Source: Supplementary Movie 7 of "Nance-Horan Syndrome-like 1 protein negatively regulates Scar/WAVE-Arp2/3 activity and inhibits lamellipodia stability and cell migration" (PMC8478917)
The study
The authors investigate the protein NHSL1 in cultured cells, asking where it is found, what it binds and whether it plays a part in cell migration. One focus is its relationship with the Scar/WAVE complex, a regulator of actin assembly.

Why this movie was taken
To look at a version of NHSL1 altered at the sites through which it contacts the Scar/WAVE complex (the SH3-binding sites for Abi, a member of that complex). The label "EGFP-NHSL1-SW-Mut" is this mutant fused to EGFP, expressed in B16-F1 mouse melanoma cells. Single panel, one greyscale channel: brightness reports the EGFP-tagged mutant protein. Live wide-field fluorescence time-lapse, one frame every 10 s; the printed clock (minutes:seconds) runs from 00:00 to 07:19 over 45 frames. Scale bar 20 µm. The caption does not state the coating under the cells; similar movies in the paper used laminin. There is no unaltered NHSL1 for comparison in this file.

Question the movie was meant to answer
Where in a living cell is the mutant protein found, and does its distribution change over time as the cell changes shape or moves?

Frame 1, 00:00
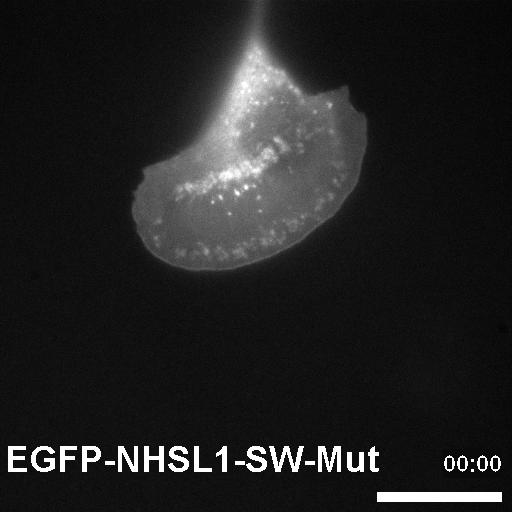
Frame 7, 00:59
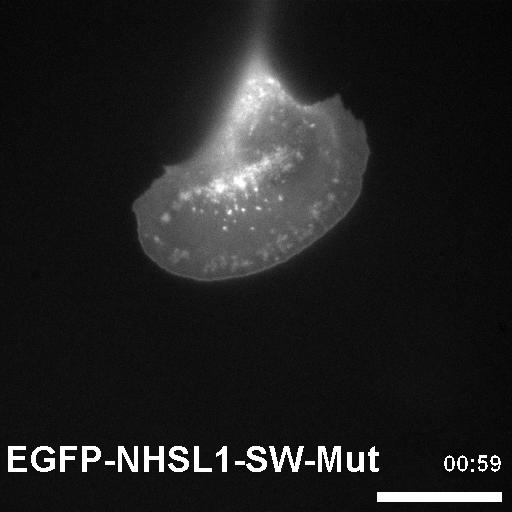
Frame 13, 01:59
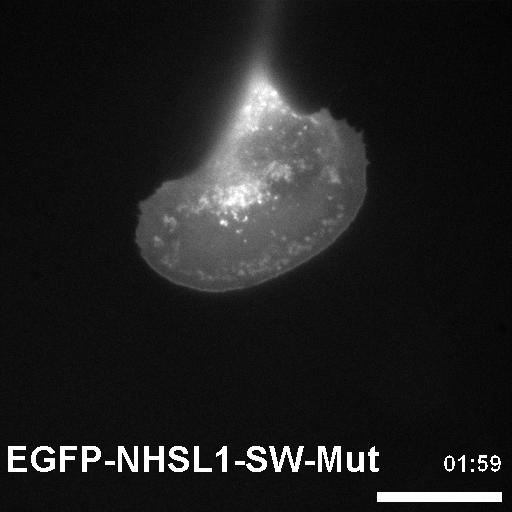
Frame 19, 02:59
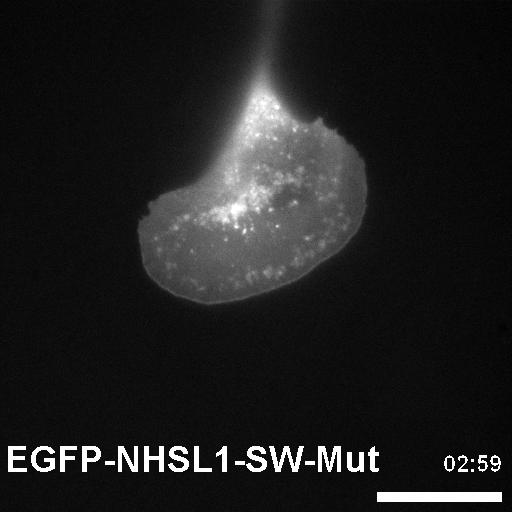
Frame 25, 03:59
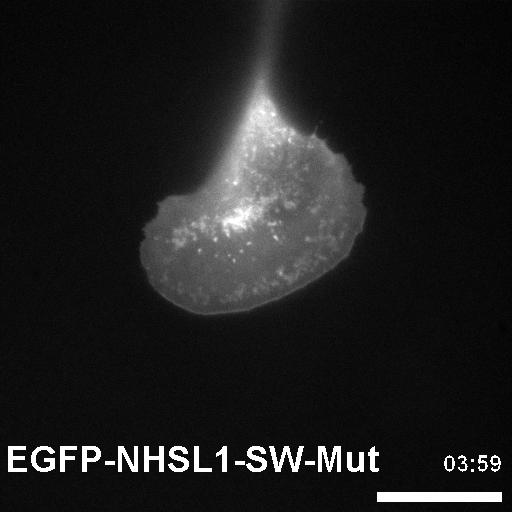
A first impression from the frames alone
A belt of short-lived mutant-NHSL1 clusters, nearly fixed to the substrate, re-forms behind the moving edge. The frames show two separate leading-edge pools: a thin line at the membrane and a belt of diffuse clusters 3-4 µm behind it. Single clusters stay nearly still relative to the substrate and then fade while new ones form ahead, so the belt follows the edge by renewal. The background does not predict this second pool. By inference, once the Abi contacts are altered NHSL1 may be held at nascent adhesions, clathrin structures or tethered membrane. Overexpression or this cell's state could also cause it.

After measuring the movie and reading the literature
Mutant NHSL1 patches trail the advancing cell edge
In one crawling melanoma cell, a mutant NHSL1 protein that cannot bind the actin regulator Abi forms, besides its line at the very edge, a second belt of short-lived patches about 2-5 micrometres behind it; patches stay put on the substrate for roughly half a minute and new ones appear ahead as the cell advances.

One crawling B16-F1 cell (1 of 1 available) expressing NHSL1 that cannot bind Abi shows two front pools: the thin edge line the authors describe, and a belt of fuzzy patches 2-5 um behind it. Spot density is 16.2 per 100 um2 in the belt and 5.0 just behind. The stage does not drift. The edge moves at about 1.9 um/min; 59 tracked patches have median velocity zero on that axis, appear about 2.6 um and vanish about 4 um behind the edge, and the pattern decorrelates over roughly 30 s. So the belt follows the edge by renewal, as the first reader said.

What is untested comes first: there is no second mutant cell, no volume or structure marker here, and no matched expression. Cause and identity are inference.

It is unlikely to be thickness: EGFP, free mScarlet and fragment 4 give 0.2-0.5 spots per 100 um2. It is not simply a brighter image either. Degraded to the brightness and noise of each unaltered cell, the mutant movie still gives 10.6-16.6, against 0.2-3.6 measured, in 5 of 6 unaltered cells; in the sixth the test is blind. A true effect of expression level on recruitment remains open, and the mutant cell is the brightest.

Fragment 3 (residues 874-1174), outside all three SH3 sites, shows a belt; fragment 2, which contains them, has an edge line without one. A docking region away from the Abi sites is therefore plausible, from one cell each.

The patches resemble lamellipodin patches in position and persistence. In the one cell carrying both proteins, unaltered NHSL1 is raised at 89% of 142 front lamellipodin patch detections, in 26 of 26 frames. If this is not bleed-through, unaltered NHSL1 already visits such patches faintly, so loss of Abi contact would increase an existing pool rather than create a new place. That narrows the first reader's interpretation. Adhesions and endocytic priming or clathrin patches remain candidates; priming patches are reported to last 5-15 s and re-form nearby.

The paper pictures the patches: Supplementary Fig. 11f is this cell and its inset includes them, but the legend mentions only the leading edge. Fragment 3's are called 'vesicular structures'. I found no description or measurement of the belt there, nor in the passages read of two later NHSL1 papers. What is new is small: a known kind of structure, a new protein in it, with kinetics from one cell. Decisive test: mutant and unaltered NHSL1 in knockout cells at equal low expression, by TIRF, with lamellipodin, paxillin, clathrin and endophilin.

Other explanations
1. High expression or state of this cell rather than the mutation (about 0.5). For: mutant belt-zone signal 70 vs 17-42 in unaltered cells; n=1; real expression effects (saturating partners) are not tested by dimming images. The blot in Supp. Fig. 11a shows both constructs well above endogenous, populations only.
2. Thickness or ruffles (about 0.07). Against: EGFP, mScarlet and fragment 4 cells 0.2-0.5 per 100 um2.
3. Identity as nascent adhesions (about 0.3). For: position, immobility, lifetime. Against: fuzzy, clumped; no marker.
4. Identity as endocytic priming or clathrin patches (about 0.35). For: Lpd marks priming patches, prominent at leading edges, which abort and reform nearby. Against: reported life 5-15 s; Lpd did not co-precipitate NHSL1 (Supp. Fig. 1f).
5. Moving trafficking vesicles (about 0.15). Against: puncta nearer the nucleus move in kymographs while belt patches do not.

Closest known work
Nearest opened: PMC7319585 (FEME review): Lpd/endophilin priming patches at leading edges last 5-15 s, abort and reform nearby; same renewal logic, but NHSL1 is not in the passages read. PMC8478917 (source, opened): NHSL1 and fragment 3 on 'vesicular structures'; no belt kinetics. PMC10272187 (opened): GFP-NHSL1 in B16-F1 enriched at the lamellipodial edge; no belt in passages read. PMC11871229 (opened): zebrafish Nhsl1b at lamellipodium tip and dots at cell-cell contacts. Abstract only: PMC2535565 (adhesions and flow boundary), PMC3801443 (Lpd in clathrin-mediated EGFR uptake), PMC11696792 (NHSL3), PMC13578402 (NHS). Left as new: NHSL1 mutant in such patches, their kinetics, and the fragment 3 versus fragment 2 contrast.

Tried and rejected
Contrast percentiles were confounded by all-round edges and replaced. Shot-noise-free covariance is as high or higher in two noisy unaltered cells (WT_N 41-75, WT_C 40-45 in the zone) and in the Nap cell as in the mutant: this counts against a mutant-only reading; those panels show no visible belt and WT_N rises inward without a peak, and the Nap mask included a bright neighbour, but a faint belt there is not excluded. First Lpd/NHSL1 tests mixed in rear edges and the vesicle field; repeated on the advancing lower front only, from 2-5 to 3.5-6 um deep, the enrichment held (88-89% of 136-151 detections). This went against my first reading that unaltered NHSL1 is absent from such patches. By eye the NHSL1 counterparts are barely above noise. Detections are not independent, as patches recur across frames. The first degradation test used one noise level and was replaced by cell-by-cell matching. Movie 2 scale is uncertain (legend bar 20 um gives a very large cell; 2.75 px/um in a check, 5.5); no belt with either.

